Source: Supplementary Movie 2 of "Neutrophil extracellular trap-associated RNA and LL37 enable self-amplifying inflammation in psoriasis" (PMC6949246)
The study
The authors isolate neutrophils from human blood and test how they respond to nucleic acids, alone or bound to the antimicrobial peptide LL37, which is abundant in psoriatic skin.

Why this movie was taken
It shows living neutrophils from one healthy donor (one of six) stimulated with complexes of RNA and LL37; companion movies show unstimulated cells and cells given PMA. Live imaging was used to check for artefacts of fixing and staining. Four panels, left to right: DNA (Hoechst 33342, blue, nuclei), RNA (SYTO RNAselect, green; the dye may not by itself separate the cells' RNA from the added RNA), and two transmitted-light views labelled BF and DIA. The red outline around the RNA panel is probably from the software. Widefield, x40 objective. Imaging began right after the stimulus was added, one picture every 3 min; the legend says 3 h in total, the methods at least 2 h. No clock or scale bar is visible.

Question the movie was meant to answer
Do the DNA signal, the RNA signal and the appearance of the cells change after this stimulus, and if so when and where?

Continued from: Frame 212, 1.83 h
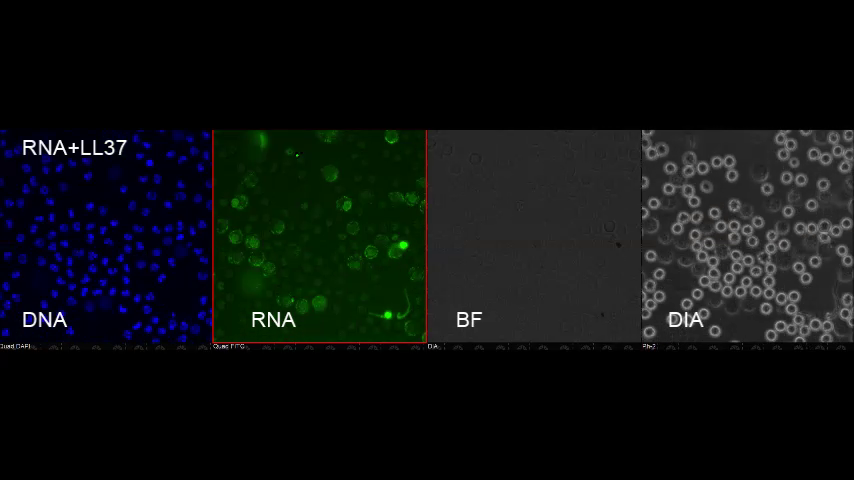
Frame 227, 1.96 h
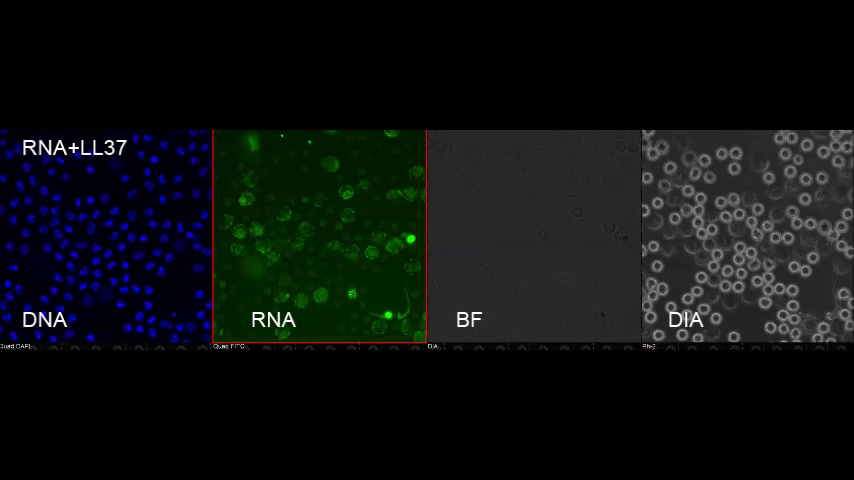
Neutrophils keep losing their membrane barrier singly, and a failure in the central cluster is now accompanied by a nuclear change. Patchy RNA-dye signal has appeared over a pale, granular outline among bright-rimmed cells. At about the same place, a nucleus that was probably compact is now broad, dim and ring-like. Loss of lobed, dense chromatin together with permeabilization would fit decondensation before NET release, but lytic nuclear swelling could look the same. In this cell the DNA stays within the outline, whereas the cloud low on the left persists as DNA and RNA-dye signal with no cell around it, as retained extracellular chromatin should.

A different pattern has appeared low in the field: intense RNA-dye speckles overlie what seems to be a bright-rimmed cell with a compact nucleus. RNA-LL37 particles binding to, or being engulfed by, an intact neutrophil would explain this, as would an aggregate settling on it.

The intense body has separated from its ghost, so their contact was loose. The tethered strand is unchanged; its clump is Hoechst-positive, its tail only faintly so.

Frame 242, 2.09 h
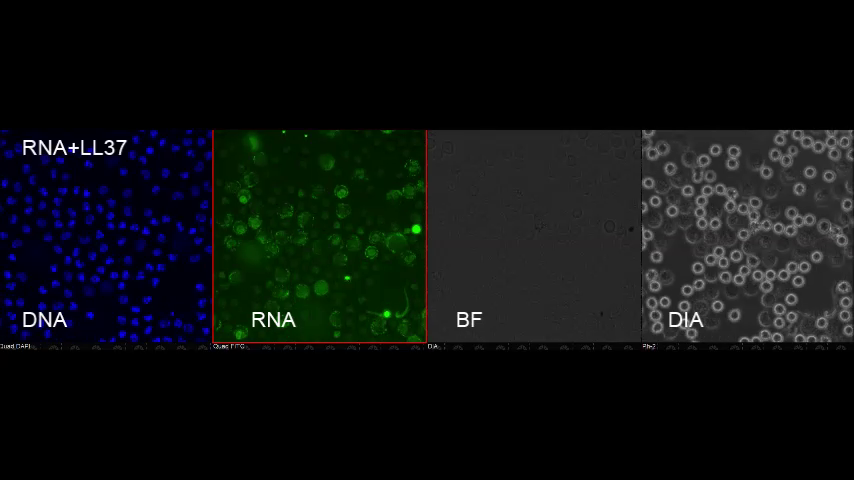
Permeabilized neutrophils keep losing chromatin compaction, and in one it advances over these eight minutes. A central ghost already outlined by RNA-dye signal had a broad Hoechst-positive nucleus. Allowing for the shared upward drift, that nucleus is now wider and fainter. Two smoother RNA-dye discs lower in the centre also overlie wide Hoechst hazes, one of them dimmer than before. DNA unfolding into the swollen cell explains this, as in NET formation or lysis, though focus or DNA loss could contribute. No Hoechst strands leave these cells, but the cloud low on the left still holds DNA and RNA-dye signal together outside any cell. The ring-like nucleus I noted is now a plain oval, so its ring shape is weak evidence.

Granular debris has appeared among the central cluster's intact cells, without matching strong RNA-dye signal; it may be a fragmenting cell or settled material. The intense speckles low in the field are gone, and a compact spot higher up may be the same material, favouring a loose aggregate over stable engulfment. Most neutrophils, a little over 70%, remain bright-rimmed, with compact nuclei.

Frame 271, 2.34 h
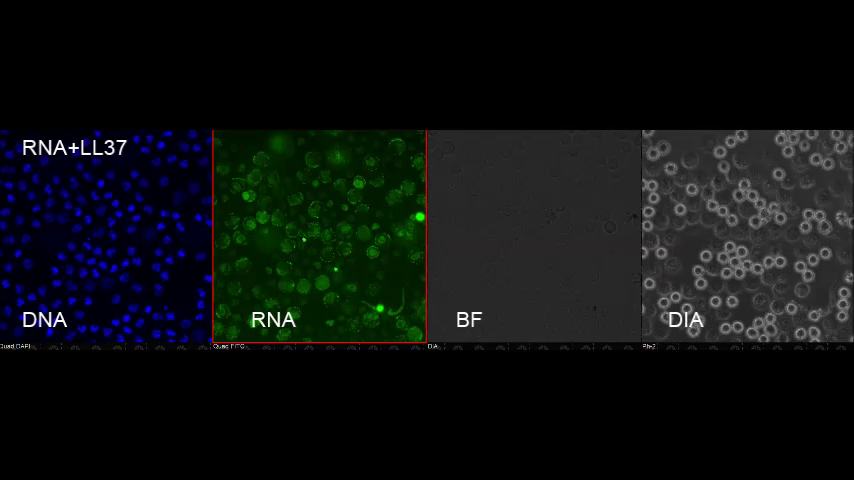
Loss of the membrane barrier is now spreading through the neutrophil population, and no longer striking only scattered cells: RNA-dye outlines and discs have become clearly more numerous across the upper and middle field, and only a little over half of the cells keep bright phase rims. Pale outlines lie between them. Cell number hardly changes over this interval, so the falling share is not just arrivals, although cells have slid and regrouped and not every disc can be traced to an intact cell. Because the stimulus has been present throughout, this rise suggests cells cross a damage threshold at different times, or that dying neighbours add toxic contents.

Broad, dim Hoechst-positive nuclei are also becoming more common, now about one in six, so nuclear loosening trails rim loss in the population as it did in single ghosts. Decondensation in NETosis or after lysis could explain this. No strands emerge, but the diffuse DNA and RNA-dye cloud on the left remains.

A tiny Hoechst dot now coincides with an intense RNA-dye spot, fitting a compact nucleic acid fragment or debris that takes up both dyes. The tethered tail still shows only a trace of DNA, and many neutrophils remain intact.

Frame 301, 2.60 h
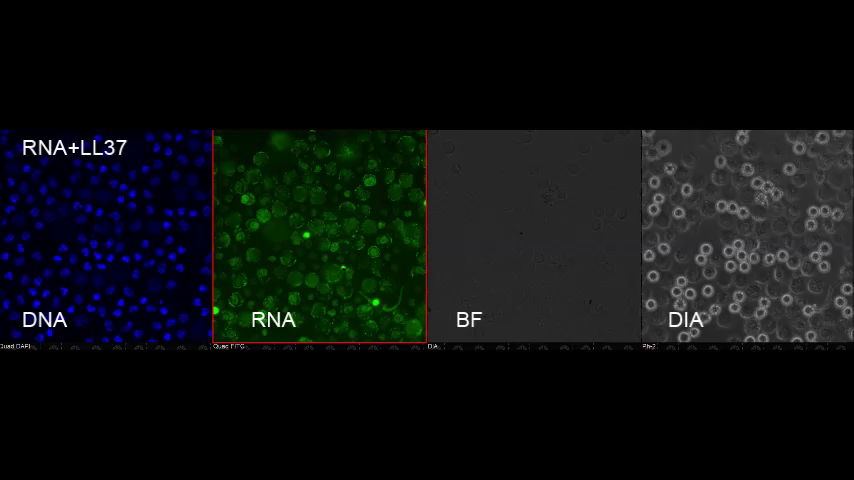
Barrier failure keeps spreading through the neutrophils: more bright phase rims have given way to pale outlines, and filled or patchy RNA-dye discs now crowd most of the field. Fewer than half of the cells keep their rims, and about a quarter of nuclei are dim. The loss accumulates from picture to picture without a single burst, fitting cells that cross a damage threshold at different times.

In one ghost, the chromatin visibly bursts its nuclear bounds. In a row of three already hazy nuclei low in the centre, the rightmost has spread within eight minutes into a faint, nearly flat Hoechst patch wider than an intact cell, and its RNA-dye disc has grown past its neighbours', while the other two dim only slightly and nearby compact nuclei stay bright. That argues against bleaching or general defocus. The DNA has thinned by spreading and has not simply vanished, as when a swollen nucleus ruptures and fills the shell; leakage or digestion may add to it.

No strands leave these cells, so lysis with decondensation and diffuse NET formation both remain open. The intense RNA-dye spot keeps only weak Hoechst signal. The tethered tail still shows little DNA.

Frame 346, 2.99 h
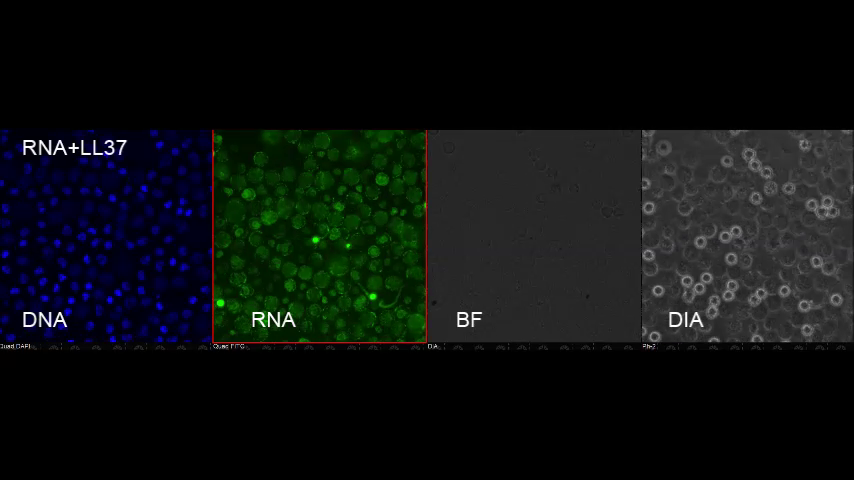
By three hours most neutrophils in view have lost their barrier: phase-bright rims remain on about a quarter to a third of cells, among overlapping pale outlines and crowded RNA-dye discs. Losses continue through the whole interval and reach the central cluster at its end. Of five bright-rimmed cells that were together there, two that touched lose their rims between one picture and the next. At the lower edge, one compact, lobed nucleus becomes a wide body half as bright in nearly the same place, while another nucleus beside the lost cells stays compact. Chromatin can therefore loosen within minutes of the envelope failing in one cell yet lag in others, which may depend on how far proteases had already reached the nucleus. Joint failure of touching cells would fit toxic contents passing between them, or simply similar exposure.

Nearly half of all nuclei are now dim and broad. A faint elongated Hoechst band nearby is probably aligned, hazy nuclei, as it breaks into separate spots, and not a released strand. The tethered clump carries a compact Hoechst spot, as it has since it appeared, and its tail almost none. Lysis and a diffuse NET-like death remain unresolved.

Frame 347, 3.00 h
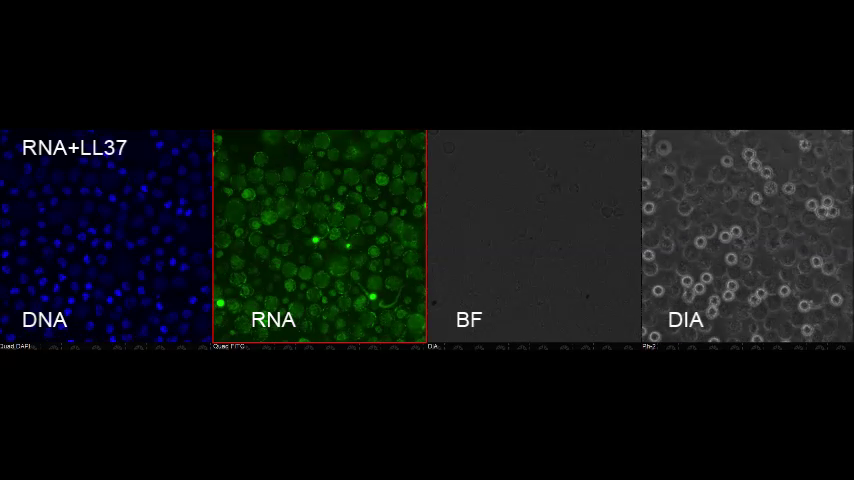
The neutrophils show no change here because this is the same picture shown again, so it cannot show that the cells have stabilised.

The population ends in a mixed state. About a quarter of cells keep bright phase rims, while crowded pale outlines and RNA-dye discs mark cells that have probably lost their membrane barrier. Hoechst shows a graded series, from small bright nuclei through broader, dimmer ones to hazes that are barely visible. That range fits cells caught at different stages of chromatin loosening and spreading, though some of the haze may be defocus.

DNA forms no convincing strands between cells, and the movie supports asynchronous death in which chromatin spreads to fill the shell and in some places lies outside it. This does not separate NETosis from lysis. The unstimulated companion stays mostly bright-rimmed with compact nuclei, so the response depends on the stimulus, while the PMA companion ends much like this one, also without strands. Separating RNA's role from LL37's would need each alone; work from RNA-LL37 studies reports that neither alone activates neutrophils (PMC11239898).

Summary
Neutrophils are short-lived phagocytes that can adhere, engulf, degranulate or release chromatin. LL37 can carry RNA into cells, but also damages membranes. At 0 h most cells were round and phase-bright, with small nuclei and little RNA-dye signal. Over the first half hour some made reversible bulges, as unstimulated cells also do. From about 0.66 h a few became enlarged and pale with patchy RNA-dye rims; one did so in view by 0.79 h. Their nuclei stayed compact at first and loosened later, over roughly half an hour or more in two traced ghosts. Nuclei in view more than tripled until about 2 h by arrival, but the bright-rimmed share then fell from about 90% at 1.70 h to a quarter at 3 h, steadily and without a burst.

Two clouds of DNA and RNA-dye signal, wider than a cell and without a cell body, persisted from 0.79 h and 1.70 h. I read pale cells as permeabilized, but no membrane-impermeant dye proves it. The file holds 25 distinct pictures: about 7.5 min apart if it spans 3 h, but only 72 min in all if they are 3 min apart.

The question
Yes, all three change, and mostly because of the stimulus. Cell appearance and RNA-dye signal change together in scattered cells from 0.66 h and in most by 3 h, when RNA-dye covers about half the field; without stimulus it covers under 2%, and most cells keep bright rims and compact nuclei. RNA-dye signal lies at rims, in patches or across whole discs, and outside cells in clouds, clumps and a tail. DNA changes later: hazy under one pale cell by 0.66 h, widening in traced ghosts from 1.05 h, and dim in about 44% of nuclei by 3 h. PMA cells end with almost the same shares of lost rims and dim nuclei, and also without strands, so absent strands do not argue against NETosis. The movie still cannot tell NETosis from lysis followed by decondensation, or cellular from added RNA.

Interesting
1. The shell fails before the chromatin. The cell that converted at 0.79 h kept a compact nucleus for about half an hour, then its chromatin swelled to fill a widening shell by 1.57 h. In PMA NETosis chromatin expands first and the membrane breaks later (PMC6138659). Early LL37 damage, or swelling without rupture, could explain the difference. Confidence: fairly high for the order in traced cells, low for the cause. Test: an impermeant dye, a membrane dye, and PAD4, protease or gasdermin D inhibitors.

2. DNA and RNA leave together as soft clouds. The first widened to more than two cell widths while its signal persisted, moved like loosely held gel, and intact cells lay around the second. These may be unstretched NETs, or chromatin from lysed cells. Confidence: fairly high for the clouds, low for their origin. Test: DNase, RNase, gentle flow, and citrullinated-histone and elastase staining.

3. Patchy rims mark this stimulus. RNA-dye discs are about twice as grainy here as with PMA, where they are smooth without bright rims. RNA-LL37 may bind failing membranes, or LL37 may gather the cell's own RNA there. Confidence: fairly high for the difference, low for its source. Test: covalently labelled RNA and LL37, LL37 alone, and confocal imaging.

